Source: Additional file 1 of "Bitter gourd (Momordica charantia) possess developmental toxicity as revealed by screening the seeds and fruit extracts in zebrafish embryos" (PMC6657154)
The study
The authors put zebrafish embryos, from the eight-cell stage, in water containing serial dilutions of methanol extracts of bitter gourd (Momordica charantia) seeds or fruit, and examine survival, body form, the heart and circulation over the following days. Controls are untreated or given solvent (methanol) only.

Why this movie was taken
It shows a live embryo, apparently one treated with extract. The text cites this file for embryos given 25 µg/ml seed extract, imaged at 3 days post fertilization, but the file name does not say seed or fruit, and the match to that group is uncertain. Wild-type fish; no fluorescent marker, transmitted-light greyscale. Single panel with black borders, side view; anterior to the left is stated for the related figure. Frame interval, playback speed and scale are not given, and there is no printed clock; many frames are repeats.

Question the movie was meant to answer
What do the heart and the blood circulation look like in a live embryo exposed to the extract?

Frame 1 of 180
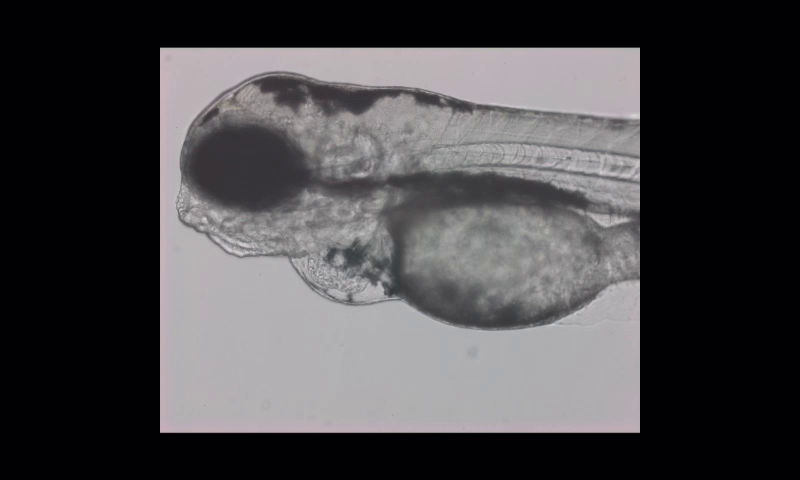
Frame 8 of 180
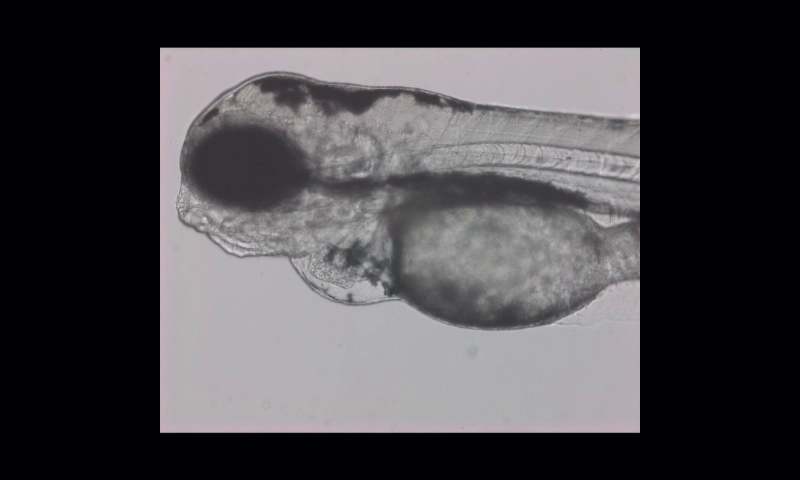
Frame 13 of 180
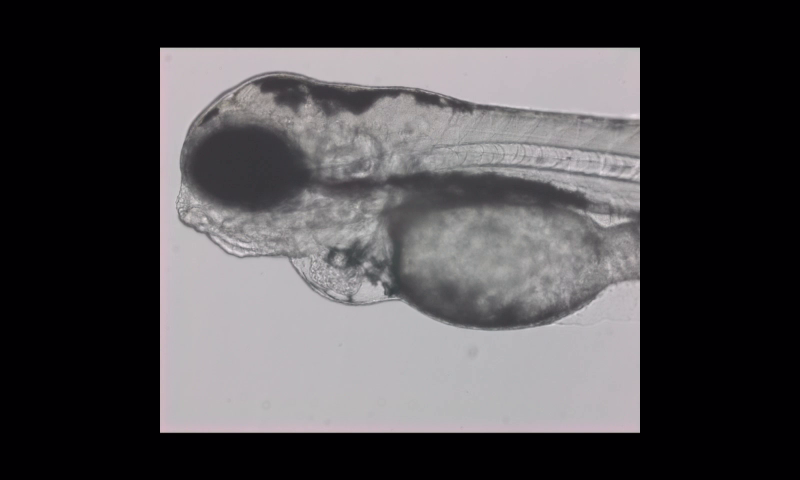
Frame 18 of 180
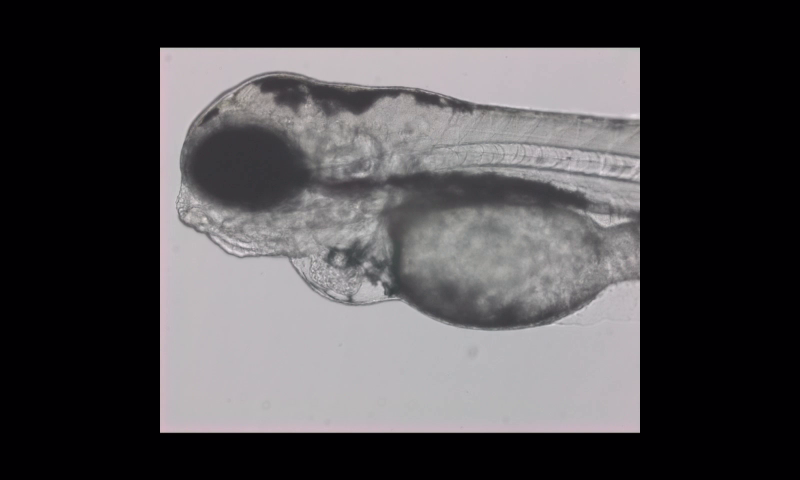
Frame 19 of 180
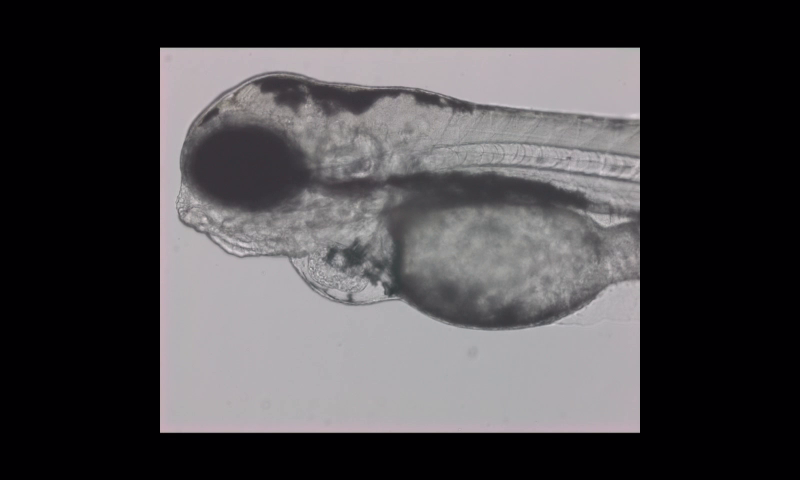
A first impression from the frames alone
Ventricular phase advances in two regimes: a three-view cycle, then a roughly twenty-view cycle. Seen: held views run partly filled (1), compact (8), full (13), partly filled (19), compact (from 25), full (31), so the form recurs about every three views. From about frame 37 the order becomes nearly smooth: compact to about 66, filling 67-76, full to about 115, partly contracted 137-161, compact 163, full 176, or about twenty views between the compact states. Inference: this looks like stroboscopic aliasing, with sampling that falls close to a whole number of beats. If so, the later rhythm is very regular from beat to beat, which says something about pacemaker stability that the notes treated as unreadable. The switch near frame 37 needs either a change in sampling interval (exposure changed near frames 13-18) or a change in beat interval. Genuine abrupt slowing is the alternative. It is less likely because the aorta shows streaked cells through many views (about 97-115) while the ventricle hardly shrinks, and one slow beat could not supply that flow. The return from compact (163) to full (176) within a few views suggests the smooth regime is already ending.

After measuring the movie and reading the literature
Apparent slow heartbeat is probably an undersampling effect
In this movie of one extract-treated zebrafish embryo the heart first jumps between shapes and then seems to run through one slow beat, but small backward steps suggest that each picture comes from a different beat, so the slowing is probably a sampling effect; what made the pattern change was not settled.

What cannot be tested comes first: the file has no timestamps, so nothing here proves how often the heart was sampled. The question is whether this one embryo's heart changes rhythm or the movie makes it seem so.

The movie holds 30 distinct pictures, each shown for six frames. The slow, ordered stretch is real in the pixels. From frame 37 to 162 the ventricle goes from compact through filling and full to partly contracted, and is compact again at 163. No shuffle gave so smooth a path (0 of 20,000), nor any random order of the movie so smooth a run (0 of 5,000). The earlier three-view cycle is weaker: two of four lag-three pairs match. Large steps return after frame 163.

One slow beat fits poorly. At frames 103-108 the heart moves about halfway to a later state in all four regions measured, then returns for two views. At 151-156 the ventricle slips back towards full, in three of four regions; the atrium is unclear. Specks drifting in the water advance monotonically across both places, so the pictures are in true order. The specks also keep a similar speed per picture before and after the switch, so the smooth stretch is not a burst of faster frames. Red cells in the vein and one intersegmental vessel could not be followed from picture to picture, although a synthetic shifted pattern was found; the aorta leaned slightly the other way. Sampling near a whole number of beats, stroboscopic aliasing, is the best reading, about 82%.

The cause of the switch is open. A 5.3% brightness step coincides with its start, but two earlier steps changed nothing visible and the drifting specks show no large change in interval. A small change in sampling or a small real change in heart period would serve equally.

The wider claim, a very regular rhythm that informs on pacemaker stability, is not established: jitter is visible and cannot be assigned to heart or camera. The pattern did not clearly repeat in either other movie: the control is suggestive (scan p = 0.05-0.17), and the second extract movie has no smooth run.

The paper gives mean rates only, about 90 against 182 beats per minute, with no frame rate or rhythm analysis in the text read. Its figures are stills. The embryo has circulation and resembles the fruit-treated fish, not the seed-treated one for which the text cites this file. Others measure rhythm with dedicated recordings. The result is a caution: apparent heart speed in this movie should not be read as physiology.

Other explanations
Genuine abrupt slowing or one prolonged beat (about 12%): for, shapes run in order, the ventricle stays compact for five views, debris shows view spacing did not change greatly, and neighbouring aortic views match slightly better; against, backward excursions in correctly ordered views, red cells not followable in vein and intersegmental vessel, and a 20-view beat would be many times longer than those just before and after it.
Burst of faster frames over one beat (about 2%): for, exposure step at onset; against, debris steps do not shrink.
Views out of order (about 1%): would explain the excursions; against, debris monotone through v17-v20 and v25-v27.
Uncoupled chambers or atrioventricular block (about 2%): for, v26 differs somewhat between chambers; against, both chambers follow the slow course and v18 moves in both.
Chance order (under 1% for the smooth stretch; 0 of 5,000). For v1-v7 chance is not excluded: path no shorter than shuffled, p = 0.93, as large steps would also give.
Within aliasing, constant sampling with a modest real change of heart period (about 35%): not excluded.

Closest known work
Nearest opened: PMC4263077 (keyword passages; optically gated beating-heart imaging). Same: images from different beats can show one cycle when taken at controlled phases. Differs: deliberate, with triggering; here it is accidental. Nothing is left as new biology; only the caution that this file cannot be read for heart speed.
PMC6657154 (source, opened): same movie, mean rates only.
PMC2664803 (opened, passages): heartbeat regularity from caudal blood-flow video, with terfenadine as known disturber; the proper test of what the first reader inferred.
PMC8533103 (opened, passages): heart rhythm from 200 frames/s recordings.
PMC6521391 (opened, passages): aqueous M. charantia in zebrafish, beats counted over 15 s; no rhythm analysis.
PMC5944013 (queried for frame rate, no match; content not read). PMC2850191 (title only): human atrial fibrillation attributed to bitter melon.
The searches found no report of accidental aliasing in zebrafish toxicity movies; aliasing itself is established knowledge.

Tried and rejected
My first draft put the switch at 75% down to the camera; the debris test then showed no large change in interval, so this is lowered. It also said that both excursions occur in all regions; the atrium does not clearly show the second, so this is narrowed. Raw vessel-pixel correlation was dropped because an avascular head patch gave the same. High texture correlation in the ventricle is wall structure, since non-neighbouring views also match (v2 and v11, 0.88). Of seven debris seeds, three were followed through all 30 views and two through about half; two failed (one lost, one fixed on a static edge), and single-step scatter (about -0.8 to 4.4 px) is too large to time individual views. Direction of the slow cycle in the atrium was not settled. Aortic streaks (frames 97-115) were not measured separately. Absolute rates and jitter in milliseconds were not estimated.

